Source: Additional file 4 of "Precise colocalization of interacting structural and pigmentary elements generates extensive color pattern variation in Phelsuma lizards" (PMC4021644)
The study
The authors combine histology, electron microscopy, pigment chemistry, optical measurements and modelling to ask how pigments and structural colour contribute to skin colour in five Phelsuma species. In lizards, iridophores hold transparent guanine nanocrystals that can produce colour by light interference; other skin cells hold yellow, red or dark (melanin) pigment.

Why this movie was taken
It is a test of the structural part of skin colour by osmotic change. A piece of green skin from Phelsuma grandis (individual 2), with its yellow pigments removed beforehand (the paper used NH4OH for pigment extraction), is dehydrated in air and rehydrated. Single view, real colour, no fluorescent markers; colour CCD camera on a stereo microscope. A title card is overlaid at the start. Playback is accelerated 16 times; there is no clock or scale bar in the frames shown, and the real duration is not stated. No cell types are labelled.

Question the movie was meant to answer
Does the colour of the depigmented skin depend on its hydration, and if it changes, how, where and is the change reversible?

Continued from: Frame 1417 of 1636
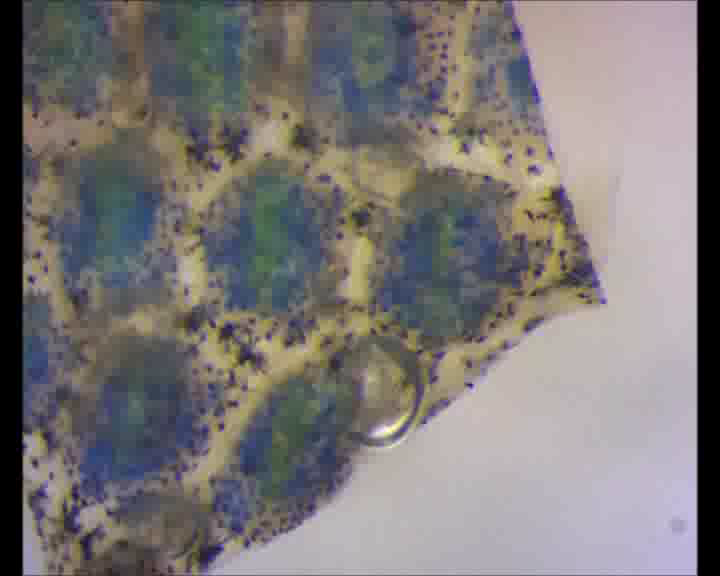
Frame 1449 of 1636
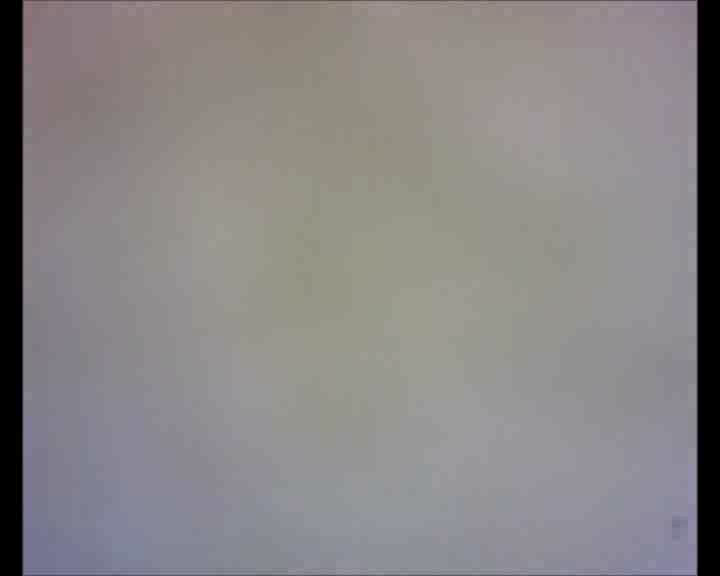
The iridophores hold their partly recovered state while they are in view: green midlines and blue flanks keep the same arrangement, so water exchange with the crystal gaps is too slow to move the reflected band here. Green glitter becomes clearer in several scales, but only as compression blur clears. It also shows that the corner scale beside the long cut edge has more scattered green than I credited, which weakens my suggestion of lasting deformation there. A faint transparent flap projects beyond that cut edge, probably loosened keratin, and the air bubble at the lower margin persists.

The skin is then dragged out of view, so its disappearance is not a collapse of reflection. It first smears into streaks in which green and blue scales can still be told apart, with a broad reddish area at one end, and then leaves only a pale, empty field. A small fixed speck, probably dirt in the optics, remains, so the change lies at the sample. The reddish area is larger than the corner scale seen earlier, which suggests a patch of red skin rather than one odd scale. Whether more water was added cannot be seen.

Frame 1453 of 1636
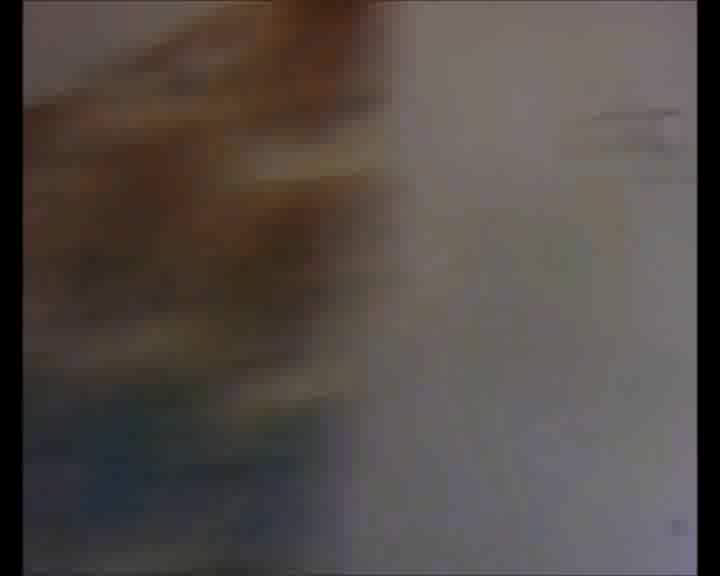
The iridophores cannot be judged reliably here, because the skin is passing through the view as streaked, smeared tissue on one side of a pale, empty background. The experimenter is still sliding or repositioning the piece, and the fixed optical speck stays put, so the blank field was an absence of skin, not a loss of reflection.

A dull blue to green area at the lower part of the tissue probably marks scales whose guanine reflectors still work. The larger reddish-brown area beside it resembles the one that passed as the piece left the view, and is probably continuous with the reddish corner scale. It fits a patch of skin with red pigment cells; in Phelsuma, red skin is attributed to such erythrophores [PMC5423961]. Motion blur and a darker image prevent any comparison of hue. Hydration therefore remains untested since the intervention began.

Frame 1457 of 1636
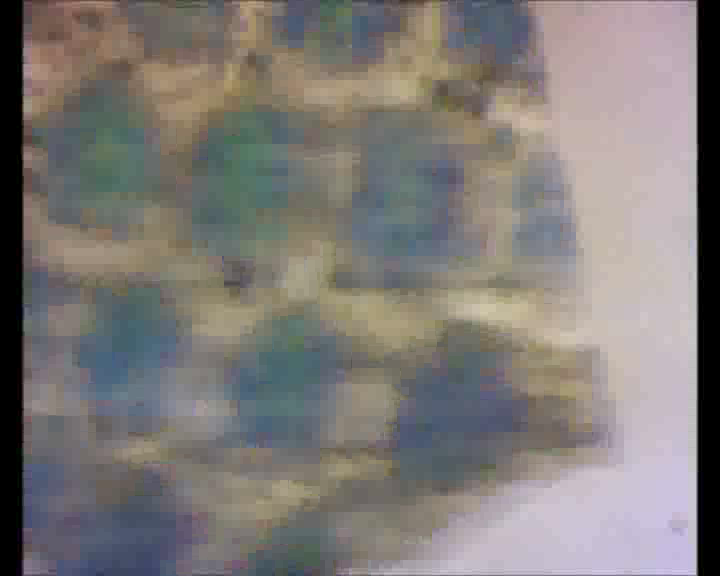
The iridophores come through the handling with their reflectors working. The skin comes back into view, still smeared by movement, and most scales show green centres with blue surrounds, so crystal order survived being moved. The jump in colour from the dark smear reflects slower motion and better exposure, not sudden water entry into the crystal gaps.

Interior scales are greener, while those nearest the cut margin, including the corner scale, stay mainly blue. This restores some weight to lasting deformation where drying was harshest, although renewed drying at the edge during handling, or margins tilted by the new position, could look the same. The centres look broader and less streak-like than the earlier midlines, but blur prevents calling this further recovery.

Reddish tissue now occupies only one corner, next to blue-green scales, which fits a local patch of red skin. No air pocket can be identified, but blur could hide small ones.

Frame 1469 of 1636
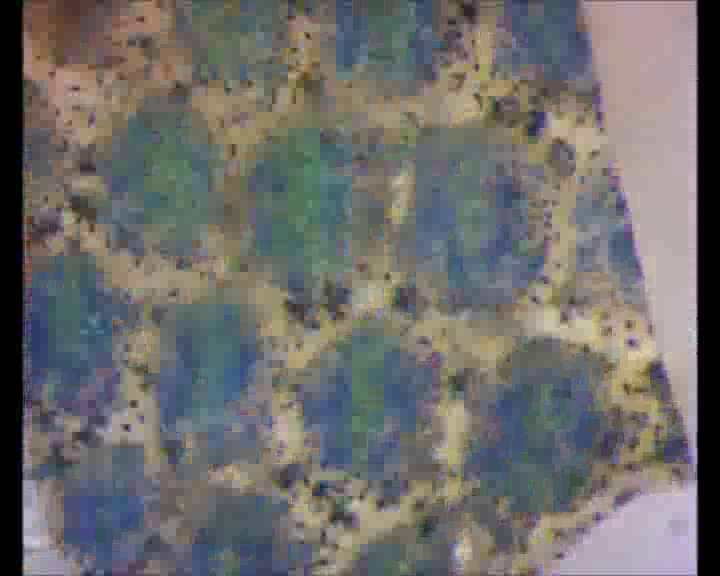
The iridophores keep their partly recovered reflection while the experimenter slides the piece back and forth. The scales shift together, and green midlines with blue flanks stay with each one, so the shifting view is handling, not water exchange. The broader centres I described earlier were blur, since narrow midlines return as detail sharpens.

The scale beside the projecting corner now shows a greenish centre and scattered green below it. Some of its reflectors have therefore probably regained wide gaps, which again weakens lasting deformation as a general explanation for blue near cut margins. The partial scale on the long cut edge stays pale blue, so local damage remains possible there.

Sharp-rimmed bubbles, probably air, briefly come into view on the lower margin. They suggest the piece is still in liquid, making renewed drying during handling less likely. The melanin-like specks reappear with image detail, not through pigment spreading, and the reddish corner persists.

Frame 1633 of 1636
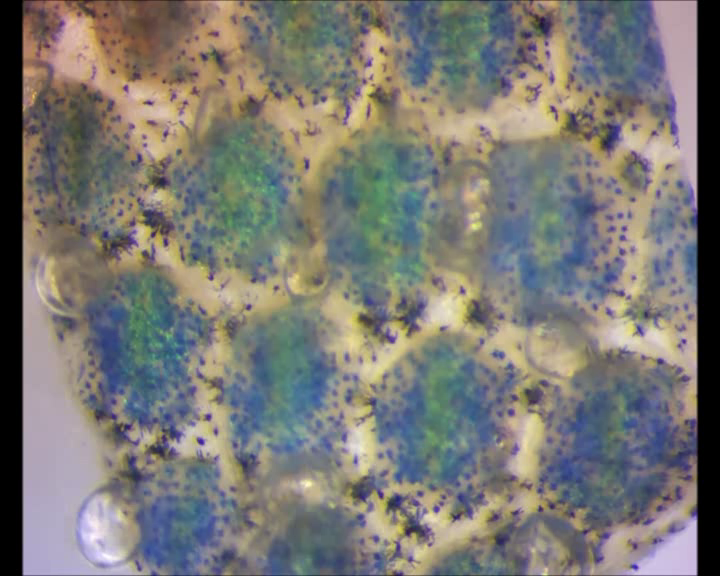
The iridophores have settled into a stable, largely recovered state. Once handling stops and detail returns, green midlines, blue flanks and glitter hold almost unchanged to the end. Most of the earlier recovery from dark to blue-green took a stretch only slightly longer than this, so gap widening has probably finished or become very slow.

Most scale centres are slightly greener than just before the handling, while the skin between them keeps its hue. Some more water may have entered, but the piece now lies about 5 degrees from its earlier orientation, so a changed viewing angle could do the same. One left interior scale has regained its starting balance of green and blue at the centre. Other centres remain bluer than at the start, as do the flanks. If the skin is still wet, simple under-hydration becomes less likely, while slight lasting deformation of the crystal gaps, scale curvature or altered refraction remain possible.

Rounded, translucent domes lie between scales and along the cut margin. The brightest are probably trapped air, while others may be lifted keratin; blur hid them earlier. They persist without visibly changing nearby reflectors.

Melanin-containing cells are again crisp and stationary. Overall, this skin's scale colour shifted toward blue and dimmed on drying, then mostly reversed on rehydration, without visible pigment movement. This supports water-dependent crystal spacing, although the movie does not resolve the crystals.

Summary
Iridophores in each scale probably reflect light by interference from guanine crystals separated by watery gaps, so water loss should narrow the gaps and shift reflection toward blue, as hypertonic solutions do in chameleon skin [PMC4366488]. This is excised, treated skin, so the changes are probably passive. At frame 1 the scales reflected green to blue-green. Surface water seemed to leave first, to about frame 329, with most scale centres still green. Blue then spread from the flanks, earliest near cut edges (frames 329–653), leaving narrow green midlines. By frame 861 nearly all scales were dark, probably because the reflected band had moved into violet or UV, with some loss of reflectivity possible. The long cut edge crept inward, still doing so at 885. Liquid was added between frames 885 and 913, and the surface wetted at once, but colour returned later: blue first, then blue-green, mostly by frame 1117. The piece spread back out mainly by about 1030. Recovery slowed by 1401. The skin was then pushed, turned slightly, dragged out of view and returned (about 1405–1471), and the pattern held to 1633. Melanin-like specks kept their pattern, masked or exposed by the changing reflection.

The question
Yes: scale colour depends on hydration. Drying shifted it from green to blue and then to nearly dark (frames 1, 653, 861). Rehydration brought back blue and green (913–1117), and the state was stable at the end (1633). The change occurred in the scales, while the skin between them stayed pale, so exposure does not explain it. Cut edges led in both directions. Reversal was large but incomplete: one interior scale centre regained its starting hue, while most other centres and many flanks remained bluer than at the start.

The movie answers clearly that colour changes with hydration and mostly reverses. It answers only partly how: the sequence supports changing crystal spacing, but crystals and spectra are not resolved, and this is one piece and one cycle. The companion movie of the same individual gives independent support: scales pressed with tweezers turn deep blue and mostly return to green without any drying, which also fits compressed gaps.

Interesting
1. Green midlines outlasted the blue flanks on drying, returned in nearly the same places and moved with their scales (653, 1117, 1417). Crest iridophores may have wider gaps or a different tilt. I am confident of the pattern but not the cause, since curvature with a distant lamp could contribute and handling turned the piece by only about 2–6 degrees. Rotating the skin widely under fixed light, with angle-resolved spectra and electron microscopy of crest and flank, would test it.

2. Blue remained unevenly after rehydration (1 versus 1633). The corner scale between two cut margins, among the first to regain blue, stayed one of the bluest, so slow water entry alone explains it poorly. Some gaps may be lastingly deformed, or the initial green may have included swelling from extraction or residual yellow pigment. Confidence is moderate, because lighting, orientation and surface liquid differ, and centres gained a little green across the handling. Repeated cycles in controlled buffer, with spectra and untreated controls, would separate these.

3. One reddish corner scale never turned clearly green or blue, and a larger reddish area passed through view during handling (1, 1117, 1441, 1453). It is probably part of a red skin patch: the companion movie shows fields of red scales beside green ones after the same yellow extraction, and red-pigmented erythrophores are described in Phelsuma [PMC5423961]. Whether its iridophores also shift, hidden by the pigment, is unknown. Pigment chemistry and histology of that patch would tell.

